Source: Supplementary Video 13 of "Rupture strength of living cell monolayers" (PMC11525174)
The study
The authors stretch suspended sheets of MDCK epithelial cells until they break, and combine force measurements, imaging and modelling to study what sets their strength. They also look at an epithelium in a living animal, the epidermis of Xenopus laevis embryos.

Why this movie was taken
It shows the embryo during the developmental period of body-axis elongation. No knockdown is mentioned for this movie, so it is presumably an unperturbed embryo. Epidermal cells express a membrane GFP marker, from mRNA injected at the four-cell stage, shown in inverted contrast (black on white). The anterior–posterior axis is vertical; the caption does not say which end is the head. Live embryos were held in an agarose well in methyl cellulose and imaged as confocal stacks. Single panel, 20 frames, 7.5 min apart (about 2.4 h in all), no printed clock. Scale bar 500 µm. The exact developmental stage of the first frame is not given.

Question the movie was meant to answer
What happens to the shape of the embryo and of its lateral epidermal cells over this period, if anything?

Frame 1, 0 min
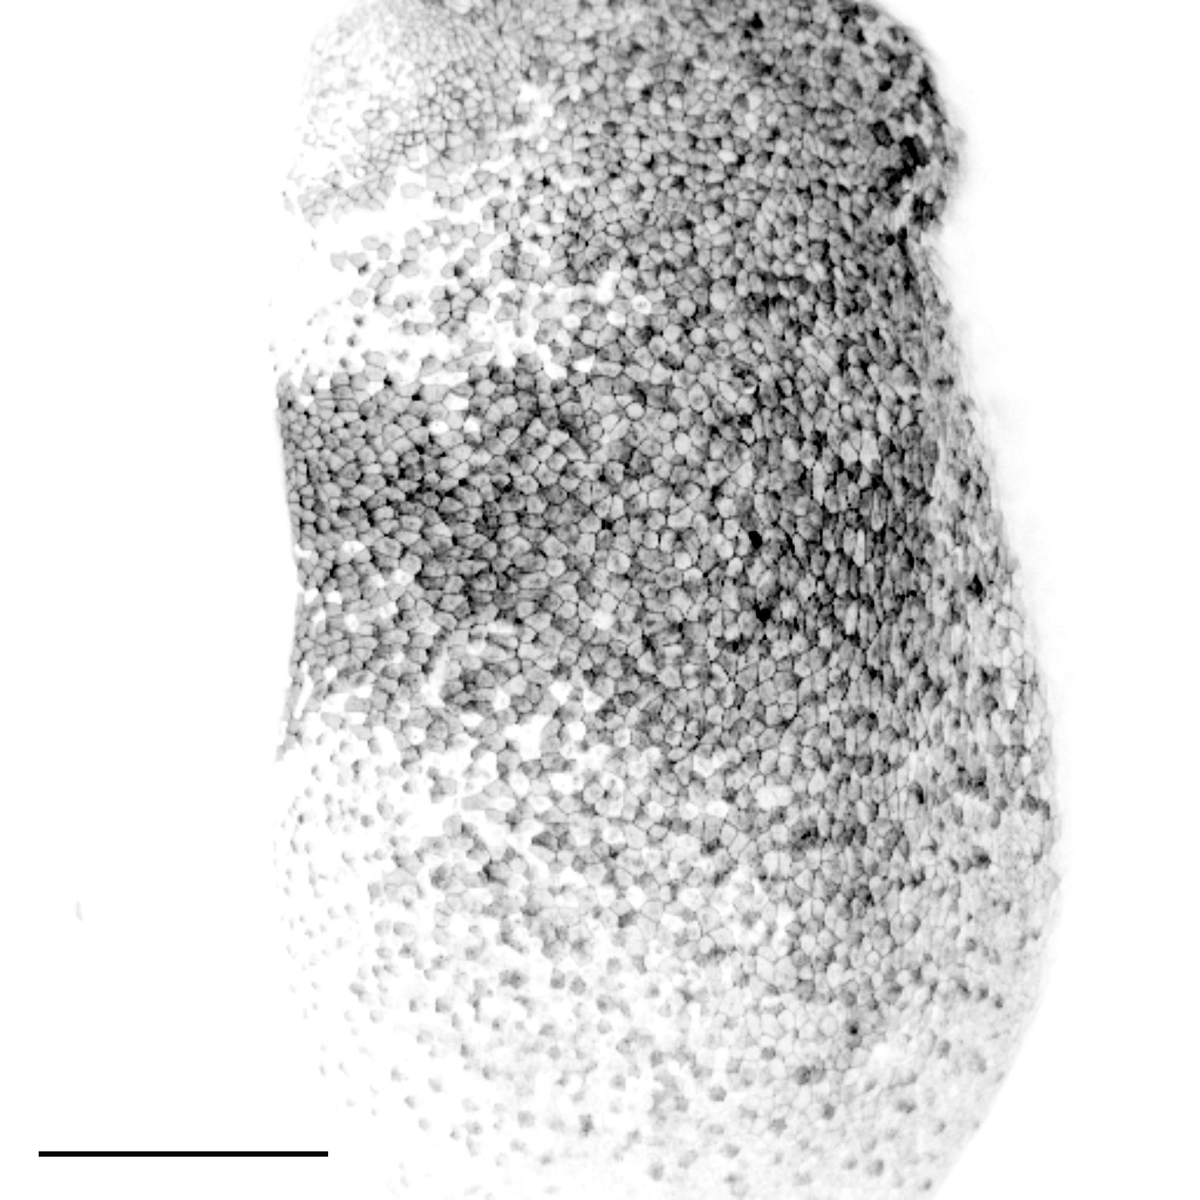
The epidermis of this Xenopus embryo is a continuous sheet that must keep covering a body that changes shape. Its outer epithelial cells are joined by tight and adherens junctions tied to actomyosin and keratin, and rest on a deeper layer. In Xenopus generally, the notochord, neural tissue and somites drive elongation by convergent extension, so the skin is probably stretched largely by tissues beneath it. It can comply by lengthening cells, exchanging neighbours, dividing or adding cells from below. The movie asks whether the embryo and its flank cells change shape, a natural counterpart to stretching MDCK sheets.

At the start the trunk is still stout, about 1.3 mm across at its widest, with both ends beyond the field. One flank bulges, probably the yolk-filled belly, while the opposite side is slightly concave. The swollen end with a patch of much smaller cells is possibly the head. Membrane GFP outlines a closed sheet of roughly 30 µm polygonal flank cells, most without strong elongation along the body axis; slender cells near the edges may be foreshortened by curvature. Pale areas probably reflect uneven mRNA inheritance rather than holes, and scattered labelled cells within them may have intercalated from the deep layer.

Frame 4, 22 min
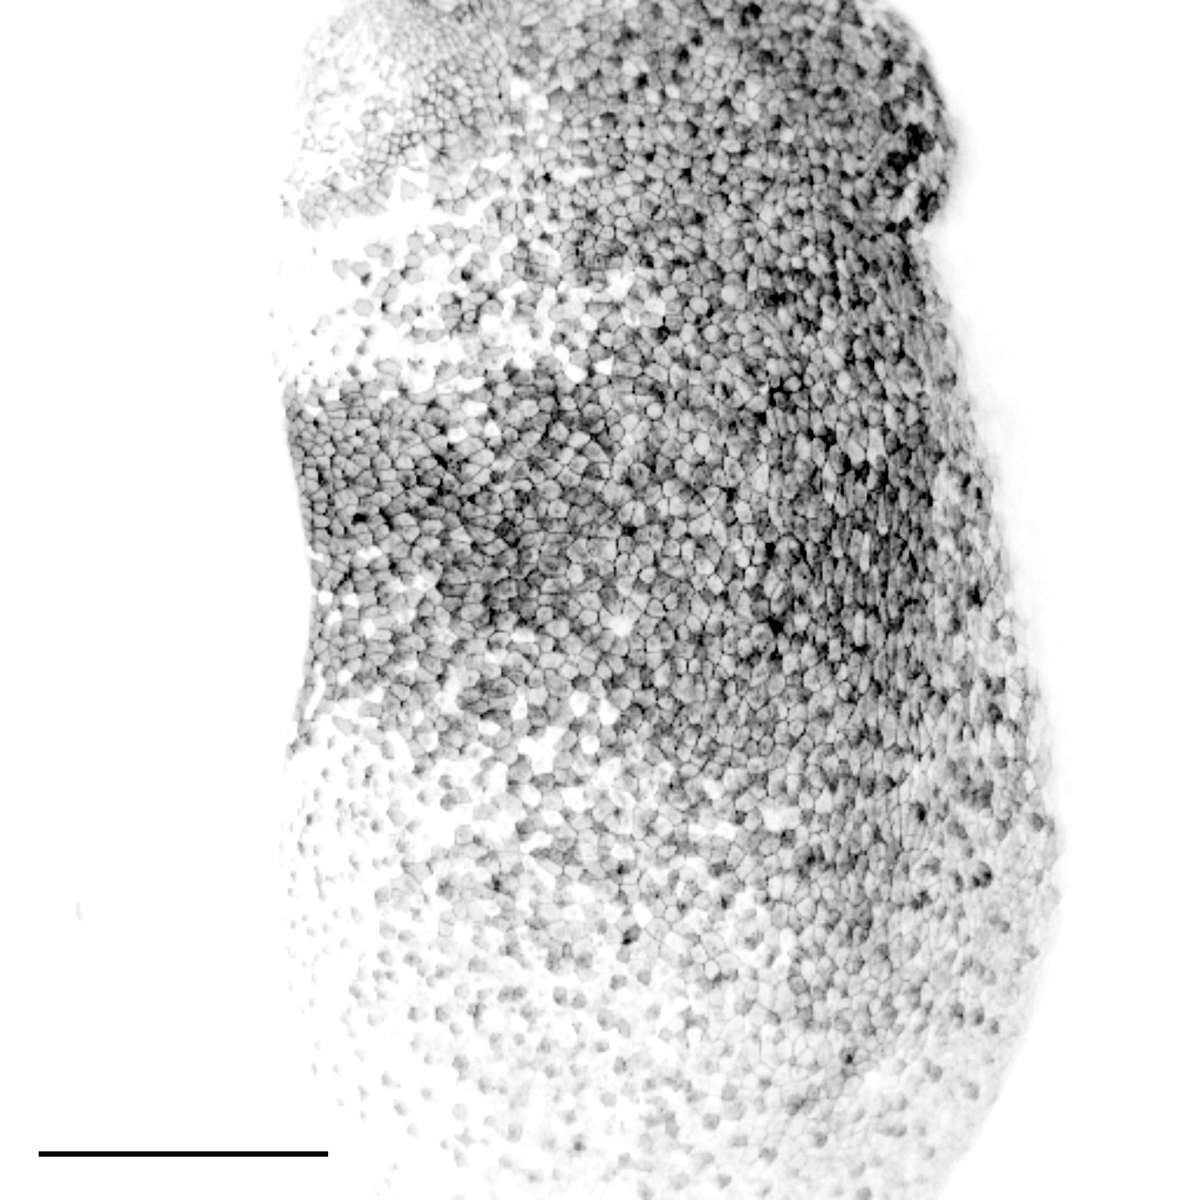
The trunk has begun lengthening, and the epidermis is carried along with it in both directions. Cells in the middle and belly side of the swollen end move about 15–30 µm outward, while mid-flank cells drift 10–20 µm the opposite way and cells farther along about 45 µm. Opposed motion of this kind is stretch rather than sliding of the whole embryo, about 5% along the mid-flank in 22 min. Beside the concave edge axial stretch is close to zero, so the trunk probably curves toward that side. Convergent extension of deeper axial tissues probably drives this.

Mid-flank cells also shift about 35 µm toward the belly, a little more than the 25–30 µm at the concave edge, while the widest part of the belly outline holds. The sheet therefore narrows by 2–3%, and the extra mid-flank motion suggests a slight roll of the trunk.

Flank cells remain polygonal, as so small a strain would hardly alter their shapes. A mid-flank cell rounds and splits in two within about 15 min, so division is adding cells as the sheet extends. No tear opens.

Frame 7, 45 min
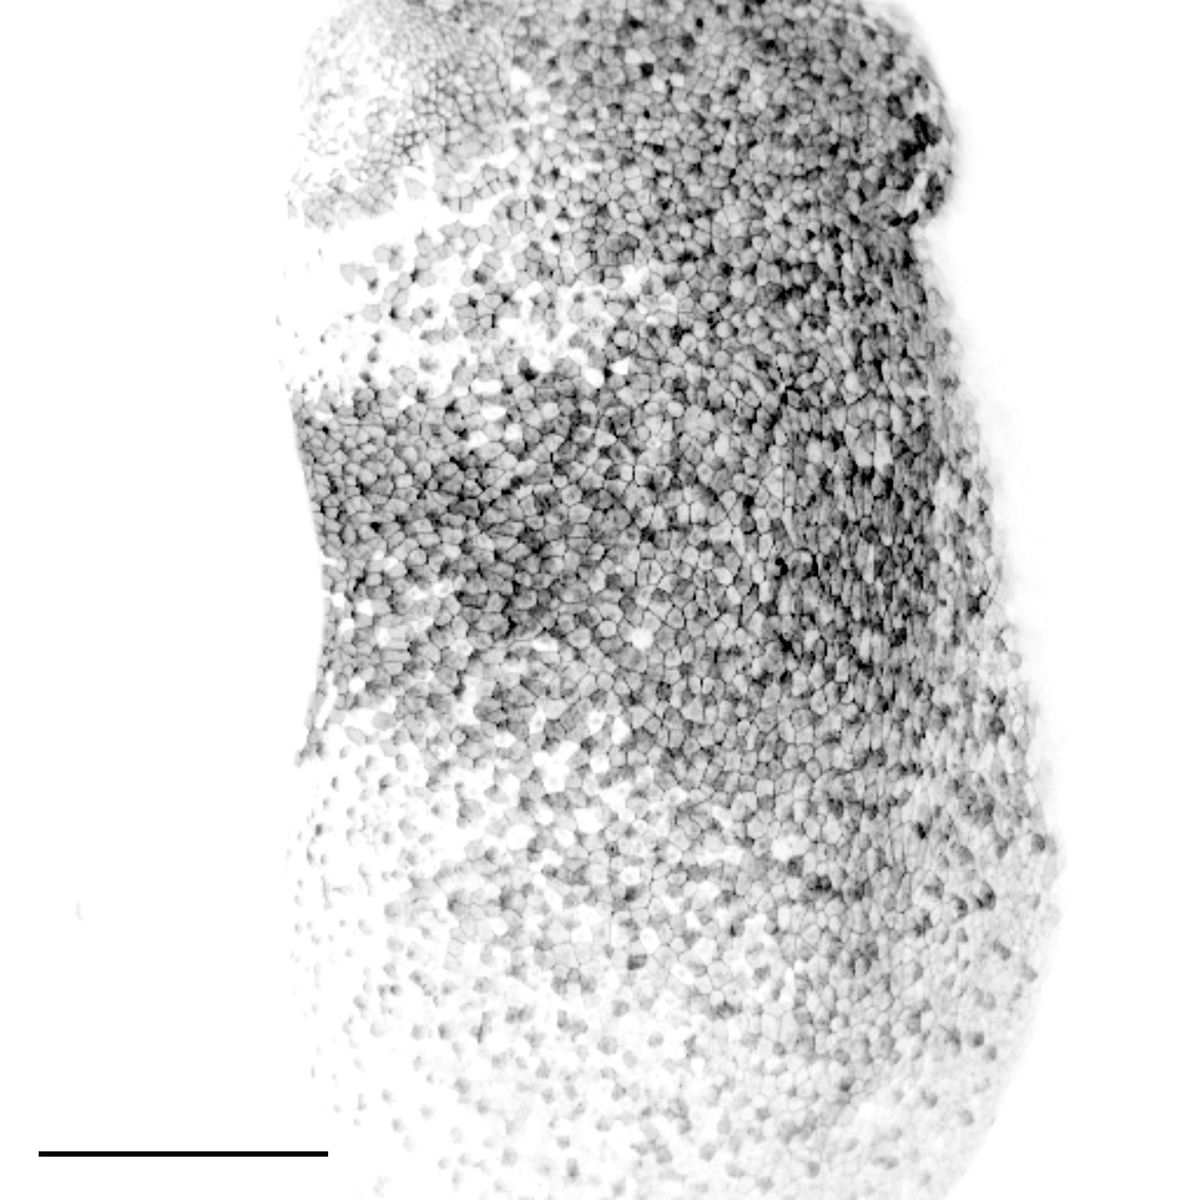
The epidermal sheet keeps moving as a coherent layer while the trunk lengthens and bends a little further beneath it. Cells in the swollen end, apart from those by the concave side, move another 15–20 µm outward, whereas a pale mid-flank cell creeps steadily, about 24 µm away from that end and 36 µm toward the belly. Cells level with it but nearer the belly move farther along the axis, about 30 µm, and only half as far sideways. Axial stretch is again nearly 6% along the mid-flank but only about 2% beside the concave edge, which fits bending, probably driven by deeper axial tissues. The waist draws in by another 20–25 µm.

The sideways motion is greatest in mid-flank and small at the belly outline, as expected if the trunk rolls slightly about its long axis. I would therefore give rolling more weight than before, although the two sides also come closer together by about 3%.

Tracked flank cells stay polygonal and mostly keep their neighbours, without obvious new elongation. In the swollen end, small strongly labelled spots at cell corners are beginning to widen, possibly deep-layer cells opening a face at the surface. No tear appears.

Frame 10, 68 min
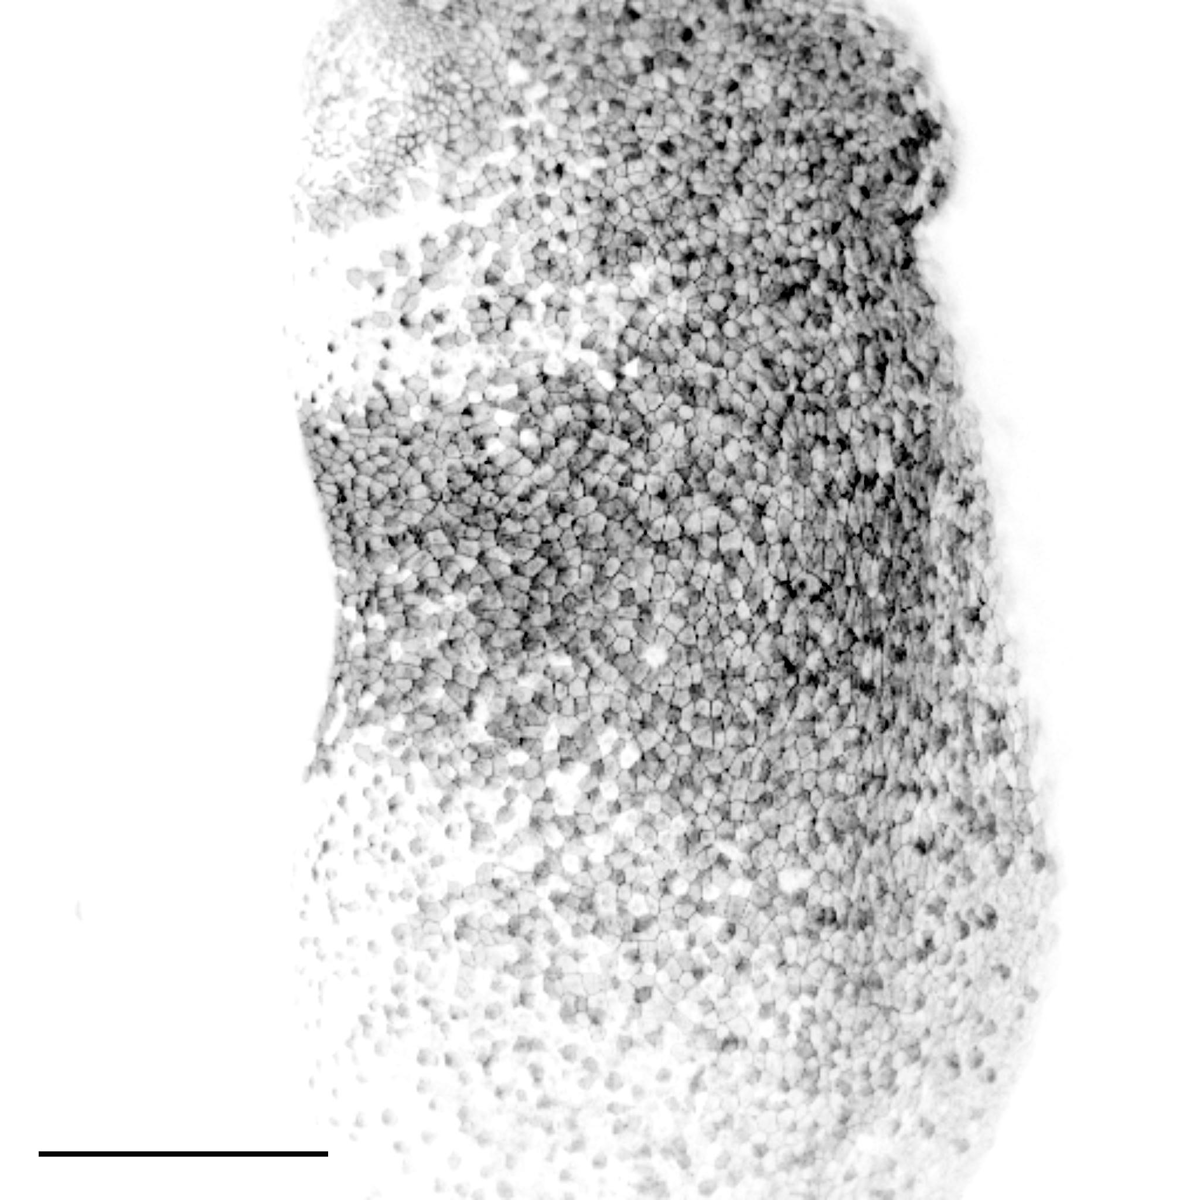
The trunk keeps lengthening, and the epidermis follows it at a steady pace. Cells beyond the waist toward the swollen end barely shift axially, and those within that end still edge outward by 5–10 µm, while a pale mid-flank cell moves about 30 µm away from it and others farther along 40–55 µm. That gradient amounts to 5–6% axial stretch along the mid-flank and about 3% near each edge, more than drift would give.

The mid-flank cell also shifts about 25 µm toward the belly, slightly more than the 15–20 µm by which the waist outline draws in, whereas cells near the belly move almost purely along the axis. Below the waist the belly-side outline also moves slightly inward, so the trunk is truly narrowing there, by about 3%. The extra mid-flank motion is about half what it was in each earlier interval, so the roll continues but is fading.

Flank cells show at most a slight lengthening along the axis and tracked groups stay together, so strain this gradual is probably shared among shape change, junction remodelling and added cells. Strongly labelled corner spots in the swollen end and pale band have become small polygons. No tear appears.

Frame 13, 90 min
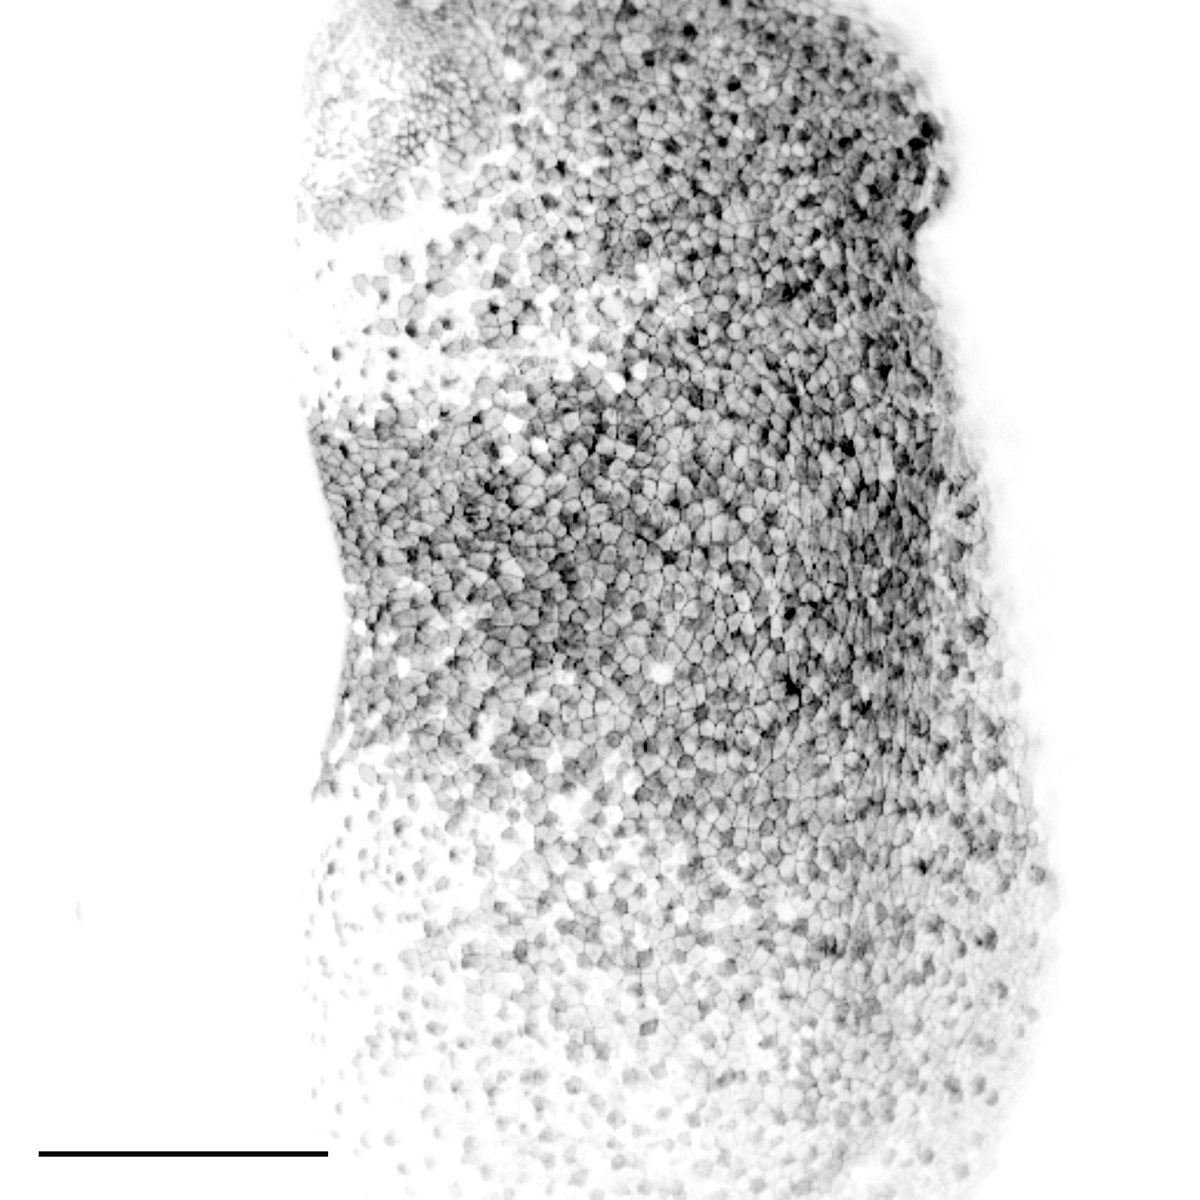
The trunk lengthens and narrows, and the epidermis takes up both strains as one sheet. Cells at the swollen end almost stay put, while cells just beyond it move roughly 10 µm along the axis, a pale mid-flank cell about 30 µm, and a strongly labelled cell farther along nearly 60 µm. This gradient amounts to roughly 5% axial stretch along the mid-flank in 22 min, against about 3% beside the waist and 2–3% at the belly edge, so the flank stretches most along its middle.

Sideways motion also grades: about 20 µm at the waist, 12 µm at the pale cell and almost none at the belly outline. A roll would move mid-flank most, so this pattern favours true narrowing, by about 2%, as expected if deeper tissues are converging and extending. Both edges lag the mid-flank, so simple bending toward the waist does not explain the axial motion well.

Mid-flank cells are by now slightly longer along the axis, by much less than the tissue itself has stretched. In the swollen end and pale band, strongly labelled faces that began as corner spots have grown about 1.5- to 2.5-fold in area. They are probably deep-derived cells emerging at the surface; in Xenopus generally, multiciliated cells insert at such corners and then expand (PMC12274442). No tear appears.

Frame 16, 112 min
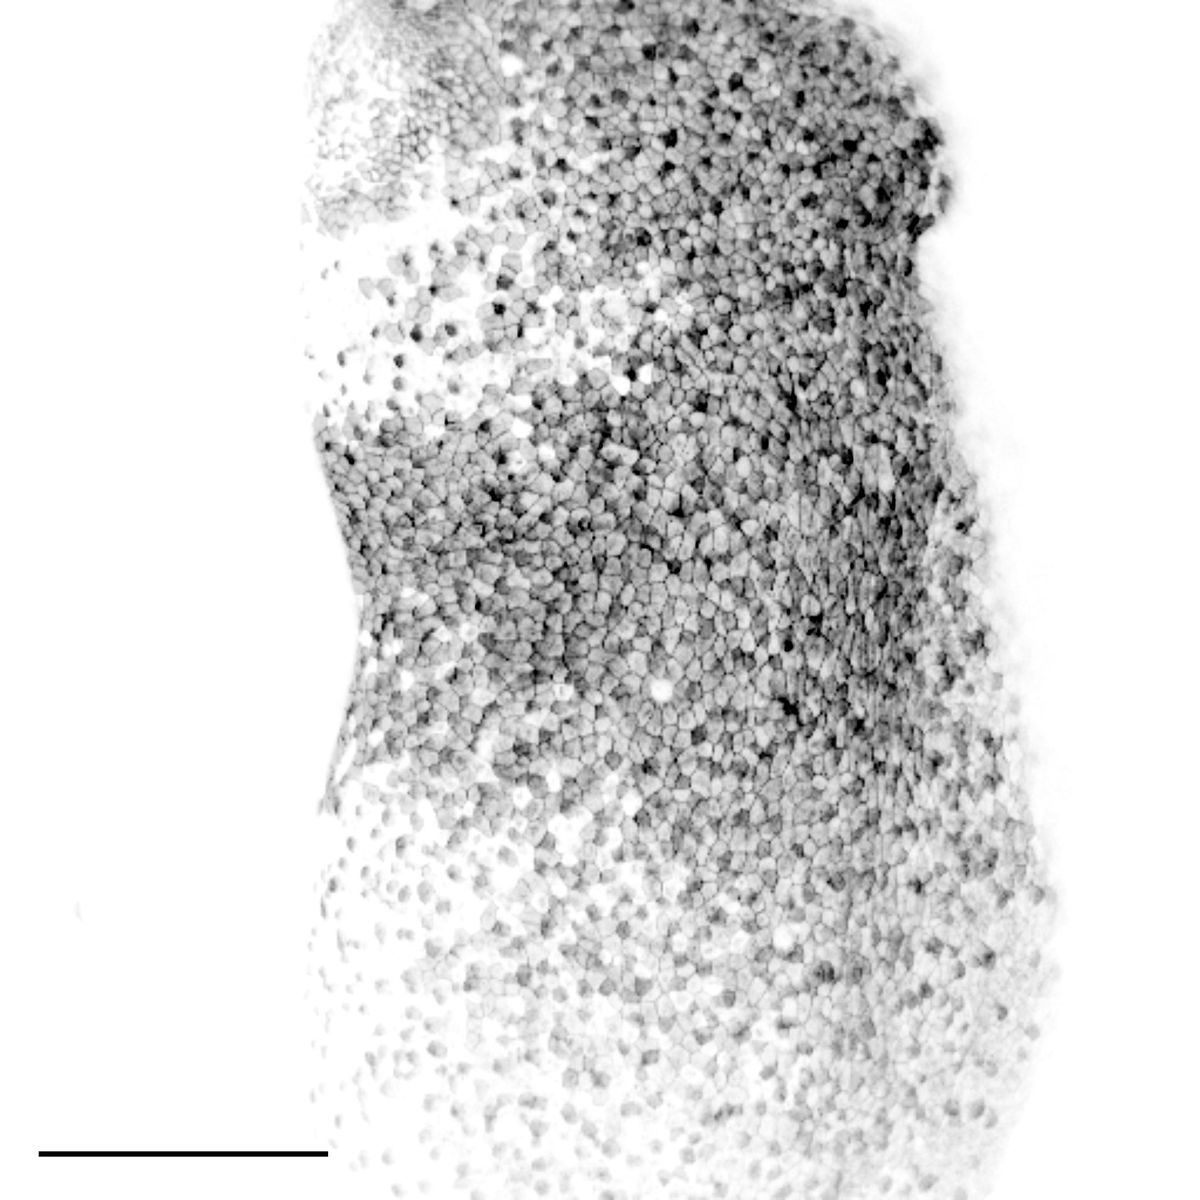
The trunk goes on lengthening a little more slowly, and the epidermis deforms with it as one sheet. Most cells near the swollen end move 10 µm or less, the pale mid-flank cell advances another 30 µm in nearly equal steps, and a strongly labelled cell farther along moves about 55 µm. That is about 4% axial stretch along the mid-flank in 22 min and 2–3% at the edges. A sustained pull like this fits convergent extension of deeper axial tissues better than a brief contraction.

Narrowing is now close to symmetric. The waist outline draws in by 10–20 µm and cells beside it by about 5–10 µm, belly-side cells shift about 5–10 µm the other way, and the pale cell between them does not move sideways. Two flanks approaching a still midline is true narrowing, about 1.5%, with little sign of continued rolling.

Mid-flank cells remain polygonal in recognisable groups. Slender, axially aligned cells persist in the belly-side band but have not become more slender, so edge curvature probably accounts for much of their shape. Strongly labelled faces stand out more in the swollen end and pale band, consistent with emerging deep-derived cells that continue to widen. No tear opens, so cell–cell adhesion evidently withstands the accumulating strain.

